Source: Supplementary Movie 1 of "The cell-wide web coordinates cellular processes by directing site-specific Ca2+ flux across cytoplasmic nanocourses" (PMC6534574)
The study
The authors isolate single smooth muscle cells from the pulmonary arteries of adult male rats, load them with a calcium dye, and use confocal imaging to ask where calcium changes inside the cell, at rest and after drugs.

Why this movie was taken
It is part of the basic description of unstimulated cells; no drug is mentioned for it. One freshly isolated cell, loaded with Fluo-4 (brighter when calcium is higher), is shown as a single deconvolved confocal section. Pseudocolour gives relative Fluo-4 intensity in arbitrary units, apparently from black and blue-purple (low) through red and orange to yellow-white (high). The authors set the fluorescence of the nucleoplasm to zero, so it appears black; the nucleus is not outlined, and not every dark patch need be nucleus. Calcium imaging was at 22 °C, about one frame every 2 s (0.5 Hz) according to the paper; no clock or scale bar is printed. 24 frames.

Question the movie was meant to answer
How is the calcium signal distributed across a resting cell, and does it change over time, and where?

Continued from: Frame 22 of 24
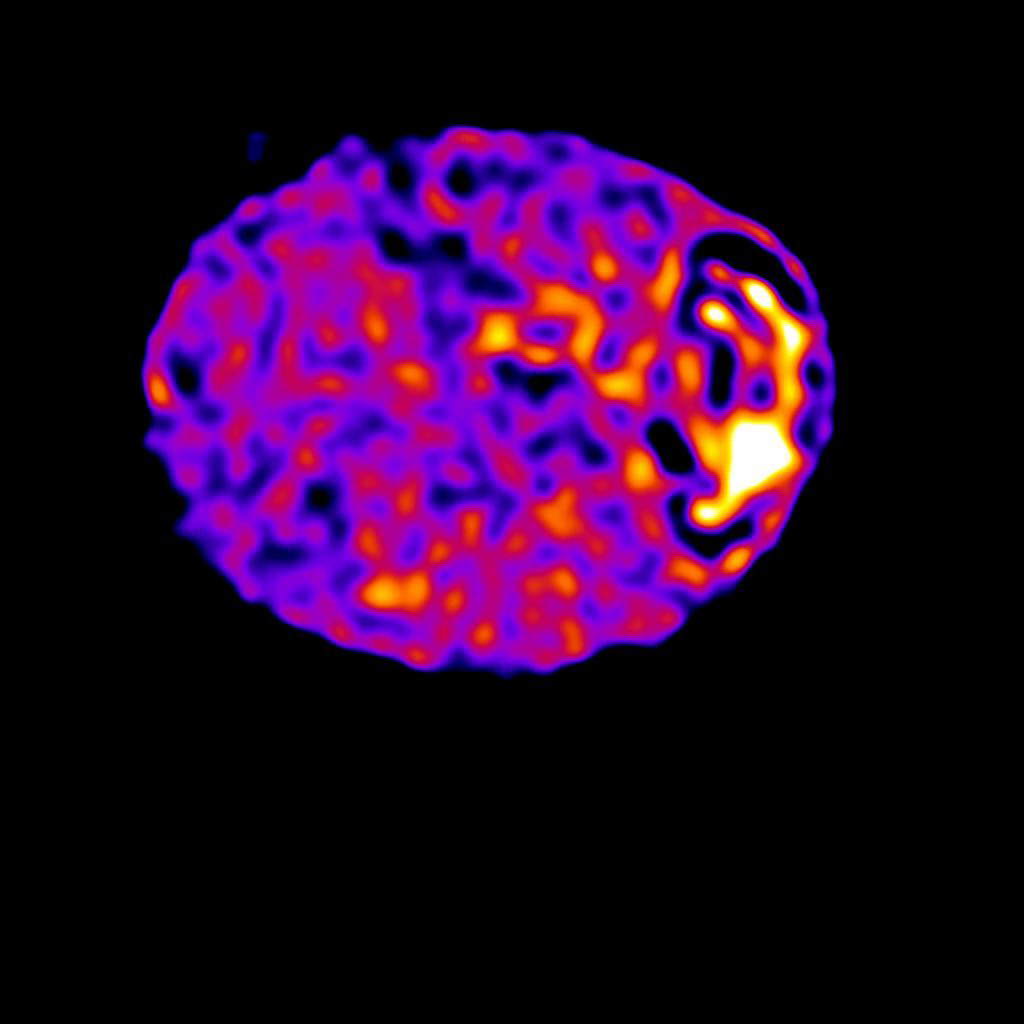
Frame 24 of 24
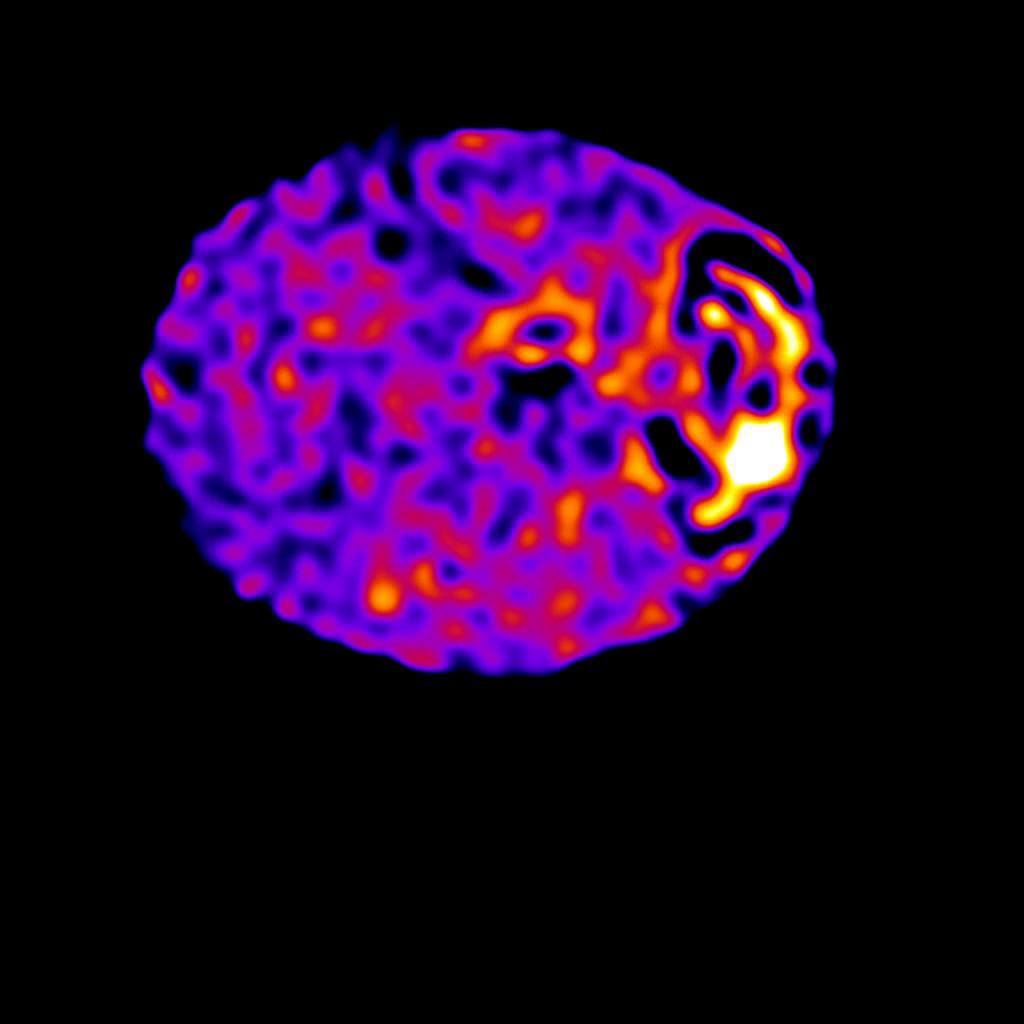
The resting cell ends about 46 s of recording with its strongest calcium signal still at the original sites, while the finer pattern keeps changing. The central ring's open upper join refills in the last frame as its outer corner dims, so the previous break was temporary. Near the bright end, the smaller ring also re-forms around the same dark spot, which fits a fixed structure seen through flicker. A moderate band now joins it along the edge of the large dark slot, but only in one frame. The isolated pair is reduced to one clear spot.

The saturated patch hardly changes in these last frames, but its saturated area is about 40% smaller than at the start and average cell signal has fallen by about the same fraction, so the decline reaches the bright end too. Bleaching or a small focus change could contribute. Overall, a fixed architecture is well supported, whether SR or dye-filled organelles. Uneven release along it remains possible, but the hotspots vary scarcely more than plain cytoplasm, so the movie does not favour release over noise. Without a wave or visible shortening, nothing indicates that these local changes became a cell-wide signal.

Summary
This unstimulated arterial muscle cell shows a fixed Fluo-4 pattern under a flickering grain. The saturated patch, its curved bands and the bordering dark slots hold their places from frame 1 (0 s) to frame 24 (about 46 s). The central group also stays put around a dark core, but its ring opens and closes at different points, for instance between 12, 24 and 36 s. The isolated site fades by 12 s, stands beside a bright partner at 24 s, and is weaker at 46 s. The ordinary mottling is partly fixed too: a little over half of its pattern is shared between any two frames, whether 2 s or 46 s apart.

Average signal falls steadily by about 40%, and the saturated area shrinks by a similar fraction; bleaching, dye loss, focus drift or falling calcium could each contribute. Known physiology suggests a working model: anchored SR leaks calcium unevenly while pumps and buffers confine it. In these cells, hotspot fluctuations were reported to shrink when SR stores were emptied and to stop when ryanodine receptors were blocked (PMC7587525). This movie does not identify SR or rule out organelle-trapped dye. No wave or shortening is visible; cell width changes by less than 2%.

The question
The movie answers the first part better than the second. It clearly shows an uneven Fluo-4 signal, strongest at one end and in the central group, at sites still present in frames 1, 7, 13, 19 and 24. Signal also changes over time, but not specially at the hotspots: after the general decline is removed, they vary about as much as plain cytoplasm, and one frame's deviation does not carry over to the next. Peaks come about every third frame (0.17 to 0.18 Hz) in both, which independent noise sampled every 2 s would also give. Real fluctuations of about 15%, the size these authors report, would be hard to detect at a single site here, so they are neither shown nor excluded. Saturation hides changes inside the brightest patch, and 2 s sampling cannot follow brief sparks. Nuclear calcium cannot be judged because nucleoplasm was zeroed.

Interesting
The central signal keeps surrounding the same dark core. SR wrapped around an organelle could create this. A mitochondrion is a fair candidate, because labelled mitochondria form static clusters in these cells (PMC7587525). I am confident of the persistence, but not of the identity. Co-labelling SR and organelles, with raw images beside the deconvolved ones, would test it.

The bright curved bands lie between dark slots that stay black throughout. If the slots are nucleoplasm, the bands could be cytoplasm in infoldings of the nuclear envelope, which in these cells shows higher Fluo-4 signal than the nucleoplasm around it (PMC7587525). Confidence is low, because deconvolution also leaves dark gaps beside very bright signal. A nuclear stain and a lamin label in the same section would decide it.

The bright end could hold denser SR, sustained release or more compartmentalised dye. It stays brightest only in relative terms, since its saturated area shrinks as the cytoplasm dims. A ratiometric indicator would separate calcium from dye amount and bleaching, SR depletion would test the source, and permeabilising the plasma membrane would reveal trapped dye. To separate release from noise at the hotspots, faster imaging with ryanodine or IP3 receptor block, and a calcium-insensitive dye as control, would help.

